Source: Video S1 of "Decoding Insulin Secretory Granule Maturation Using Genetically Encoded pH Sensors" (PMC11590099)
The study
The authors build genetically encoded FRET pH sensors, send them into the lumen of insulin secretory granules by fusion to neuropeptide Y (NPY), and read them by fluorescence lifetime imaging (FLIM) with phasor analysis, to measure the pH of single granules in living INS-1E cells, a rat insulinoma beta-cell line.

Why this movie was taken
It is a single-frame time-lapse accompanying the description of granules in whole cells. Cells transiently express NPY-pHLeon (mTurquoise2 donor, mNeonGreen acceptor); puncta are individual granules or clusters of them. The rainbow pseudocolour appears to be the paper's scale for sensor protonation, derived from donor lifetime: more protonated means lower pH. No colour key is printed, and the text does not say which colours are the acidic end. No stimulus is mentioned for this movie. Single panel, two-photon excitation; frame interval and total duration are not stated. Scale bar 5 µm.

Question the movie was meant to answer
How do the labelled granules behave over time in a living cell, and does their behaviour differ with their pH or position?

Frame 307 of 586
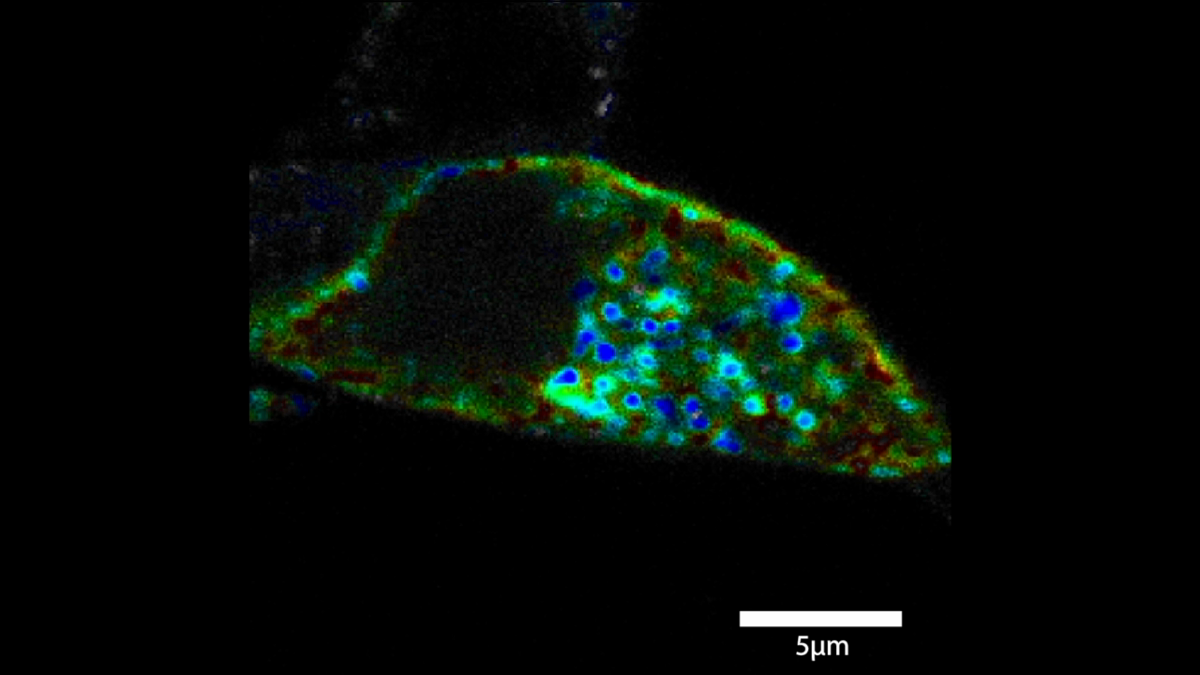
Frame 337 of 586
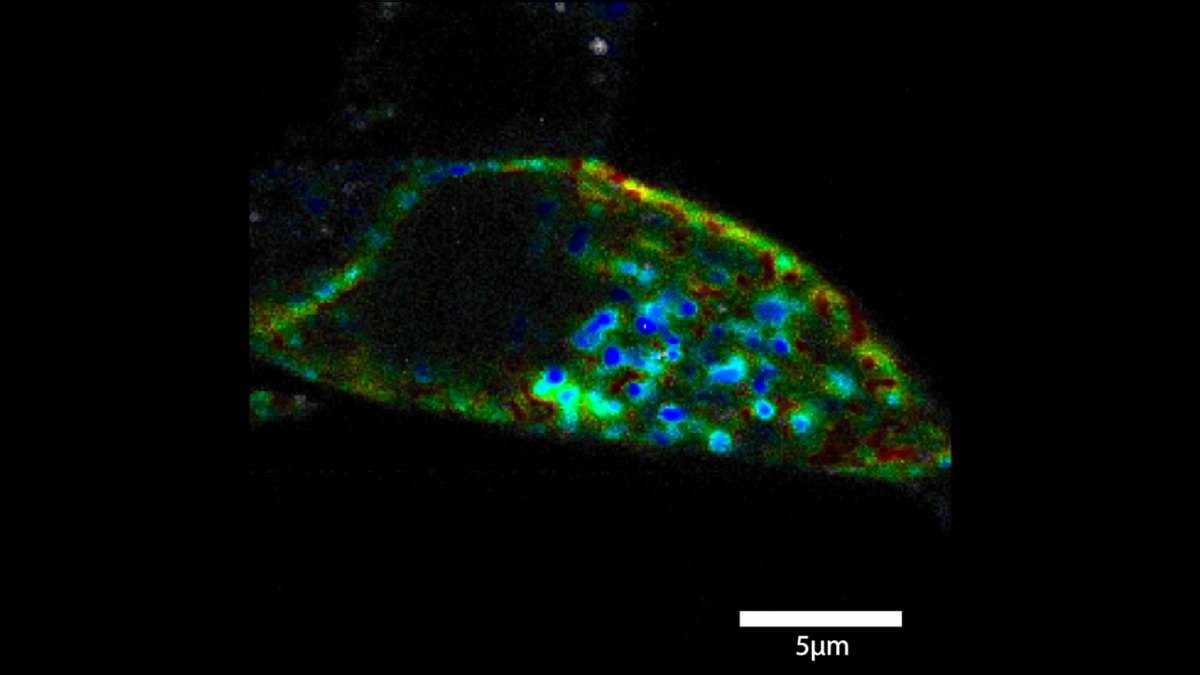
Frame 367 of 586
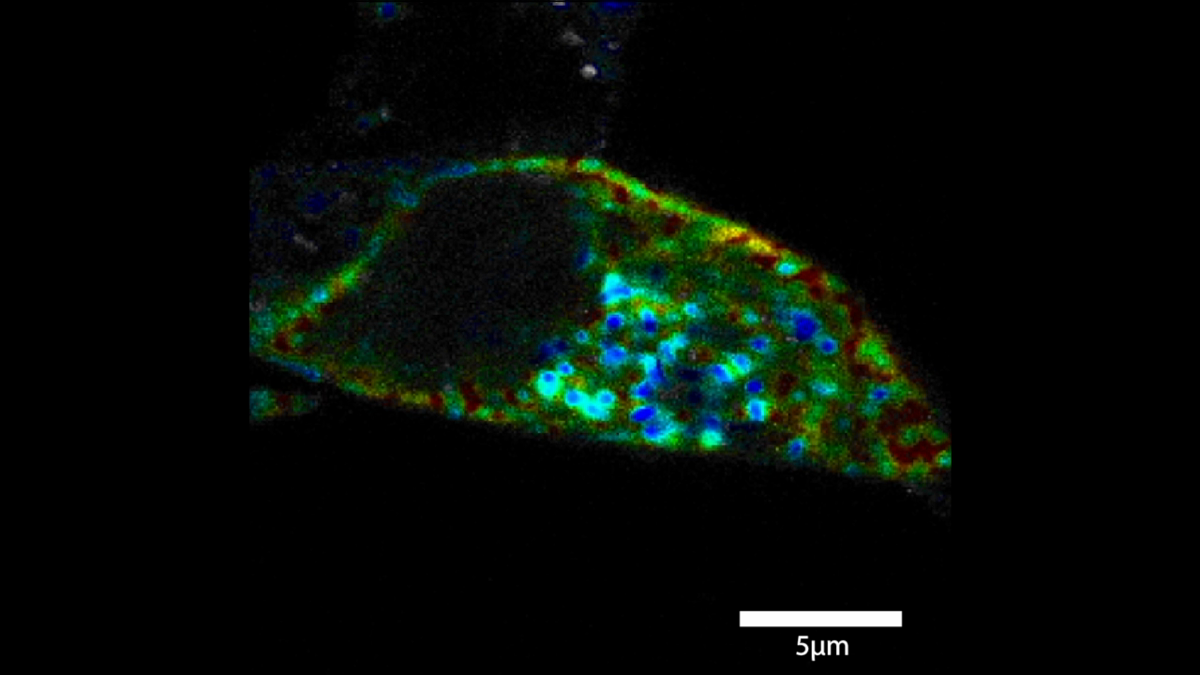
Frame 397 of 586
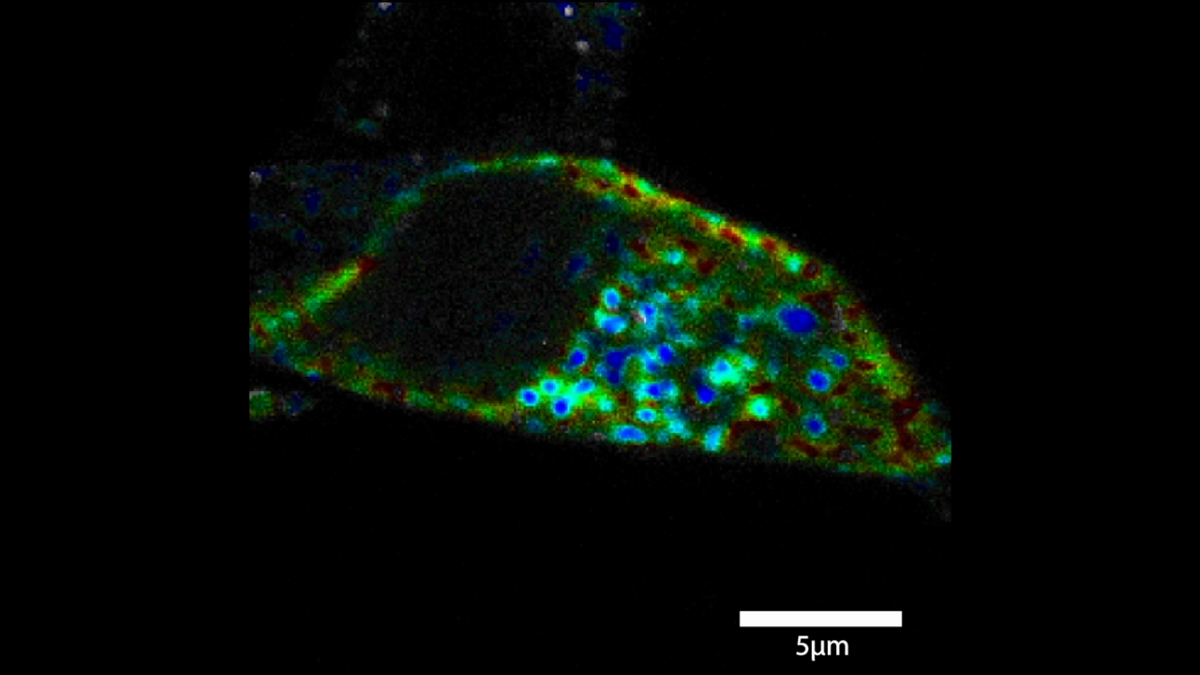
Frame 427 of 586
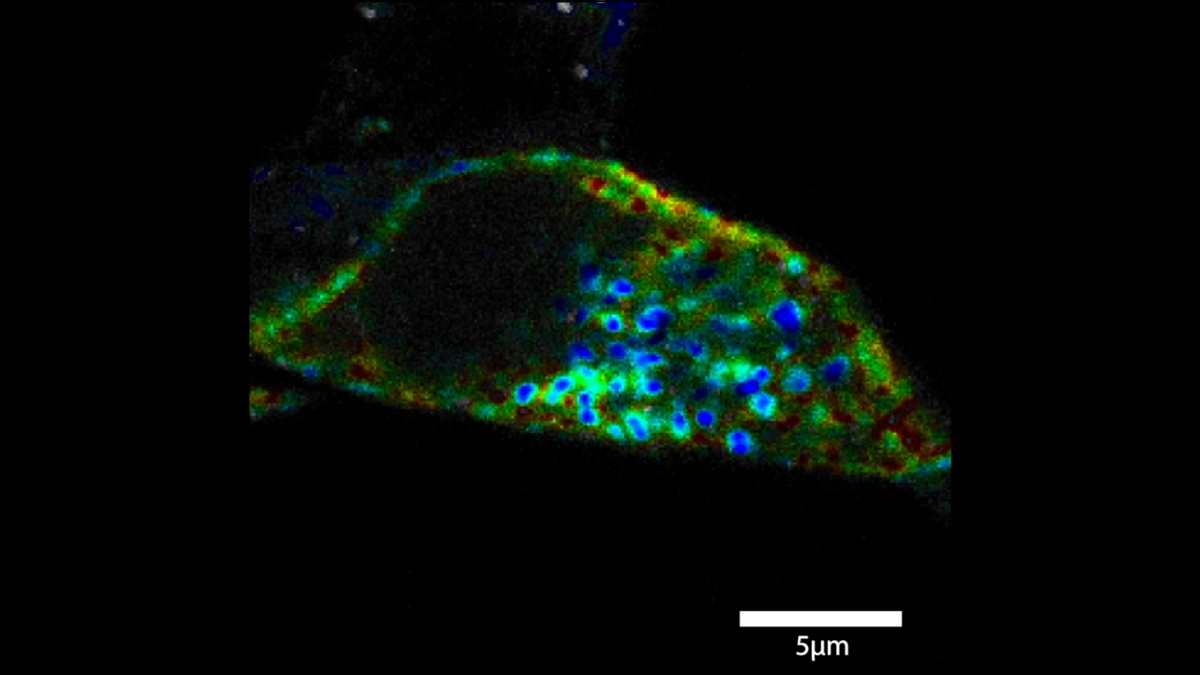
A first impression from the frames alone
Less-protonated bright core edged by acidic granules at the lower nuclear border. Seen: the persistent patch often has a bright core of low to intermediate protonation, with strongly protonated puncta at its ends or margin (307-337, 461-511, 560). The core is brighter than the diffuse signal, so dilution of granules by dim ER signal does not easily explain it. Established: pH falls from TGN to mature granule. Inference: TGN or newly budded granules with acidifying products around them. If so, the movie holds an in-cell maturation gradient over 1-2 µm. Blurred packed granules remain possible, since the patch sometimes resolves fully into acidic-cored puncta.

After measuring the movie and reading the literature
Steady less-acidic patch beside a beta-cell nucleus
In one insulin-secreting cell a bright, less acidic patch stays beside the nucleus for the whole movie; acidic granules are no denser around it than elsewhere, granules within about 1 micron look less acidic, and what the patch is cannot be told from the movie.

The tests that would identify this patch, a Golgi marker, a transport block or raw lifetime unmixing, cannot be run on a colour movie of one cell. What follows is a description of that cell and not of beta cells in general.

A bright patch of intermediate protonation sits at the lower nuclear border in 150 of 152 distinct images, with a median area of 0.39 um2, and its centre wanders by less than half a micron. It was there from the start, not only from frame 307. Equally bright pixels elsewhere in the granule pool are more protonated. This half of the observation is confirmed.

Acidic granules do edge the core in chosen images, but not more than anywhere else. The acidic fraction of a shell around the core exceeds random placements in 74 of 150 images, with a mean excess of 0.0045 (CI -0.006 to 0.019). In the frames the reader named it is 28 of 70. One added granule per image would have been detected. Against this, the shell is slightly richer than at the same place at other times, by 0.016.

Granules nearer the patch look less acidic. Subtracting local background leaves the difference unchanged at the centre, 0.20, and reduces it by 28-45% at 0.4-1.2 um, leaving 0.07 with intervals above zero; beyond 1.2 um it is not distinguishable from zero. A residue is therefore seen. Whether it is maturation, saturation or leftover mixing is untested. A dim area elsewhere in the pool shows an equal or larger deficit without a patch, and eight outward and nine inward tracks change in opposite directions, as mixing would predict, but are too few.

Could packing make the core? Real pool crops stacked in two layers reproduce the patch's mean colour and about 60% of its core area. One layer, or granules stacked without extra diffuse signal, seldom do (0.7-3.9%). The patch's background is about twice as bright as the pool's and less protonated. The first reader was right that ordinary dim signal is not enough; a doubled one nearly is. I infer a crowded site over dense ER, Golgi or thicker cytoplasm (50%). A TGN with young granules fits too (33%): literature gives TGN a pH near 6.1, and in INS-1E cells PICK1 and ICA69 vesicles flank TGN38 structures.

The source paper's Fig 4D shows the same kind of object in another cell and calls it caged granules. Fig S3 shows sensor and insulin together in puncta, without a Golgi marker. What remains new is small: the patch persists in this cell, and its acidic rim is not distinctive.

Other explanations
1. TGN/Golgi with newly budded granules, about 33%. FOR: fixed place and excess less-protonated sensor; residual corrected gradient within 1.2 um; core p about 0.53, near pH 5.7 if Fig 2D applies, and mixing with acidic granules would make its own pH higher; TGN about 6.1 (literature value in PMC9526250). AGAINST: no acidic enrichment over the pool; tracks give 8 outward (median dp +0.087) and 9 inward (-0.061), a reversible change as mixing predicts, but too few to decide. No marker.

2. Less acidic stored ('caged') granules, the authors' reading of Fig 4D, about 12%. FOR: similar look and place; low corrected values in 17% of puncta at <0.4 um. AGAINST: at 0.4-1.6 um only 4-7% of corrected puncta fall below 0.7, as in the far pool (5-9%). No actin or age marker.

3. Packed acidic granules blurred by optics alone, about 4%: fails the stacking test.

4. Saturation, drift, bleaching or repeated frames as the cause, about 1%: drift <=0.3 px, slight dimming, repeats removed. Saturation does limit core values.

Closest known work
PMC11590099 (source, opened): nearest. Fig 4D, a less acidic juxtanuclear cluster with an acidic punctum beside it, called caged ISGs. Left as new: only that such a patch persists in 150 of 152 images of one cell, and the negative edge test.
PMC3635858 (opened, passages): INS-1E; PICK1/ICA69 vesicles on both sides of TGN38 structures, proposed as budding granules. Same layout idea; fixed cells, no pH.
PMC9526250 (opened, passages): cites TGN about pH 6.1, ER 7.3; cargo condenses in TGN. No granule pH map in the passages read.
PMC5094852 (opened, passages): perinuclear proinsulin in WT beta cells; acidification a maturation step; no in-cell pH gradient in the passages read.
PMC8401130, PMC10522040 (opened, passages): state that acidification accompanies granule maturation.
PMC5739301 (HID-1 and TGN acidification): could not be opened.

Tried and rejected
First full-frame map script ran out of memory; redone on a crop. Pixel profile from the core edge (p 0.60 at 0.14 um, 0.54 at 0.6 um) not used: every granule edge mixes colours and the core was chosen as p<0.66. My earlier statement that the gradient mostly disappears on background correction was too strong and is withdrawn: a check shows a residue with CIs above 0 to 1.2 um. Edge-distance matching also leaves a deficit near the patch (0.9-1.7 um from the cell edge: 0.97-1.01 v 1.08-1.10), but none at 0.5-0.9 um (1.02 v 1.02) and 0.03 at 1.7-2.1 um. The corrected deficit is not unique: a dim upper-pool area (x726,y280) has a larger one, 0.25, with no bright patch there. Positive control for raw punctum p: 0.53 at the cell edge to 0.86 inside, matching Fig 4E. Track-based budding test too sparse (17 tracks).

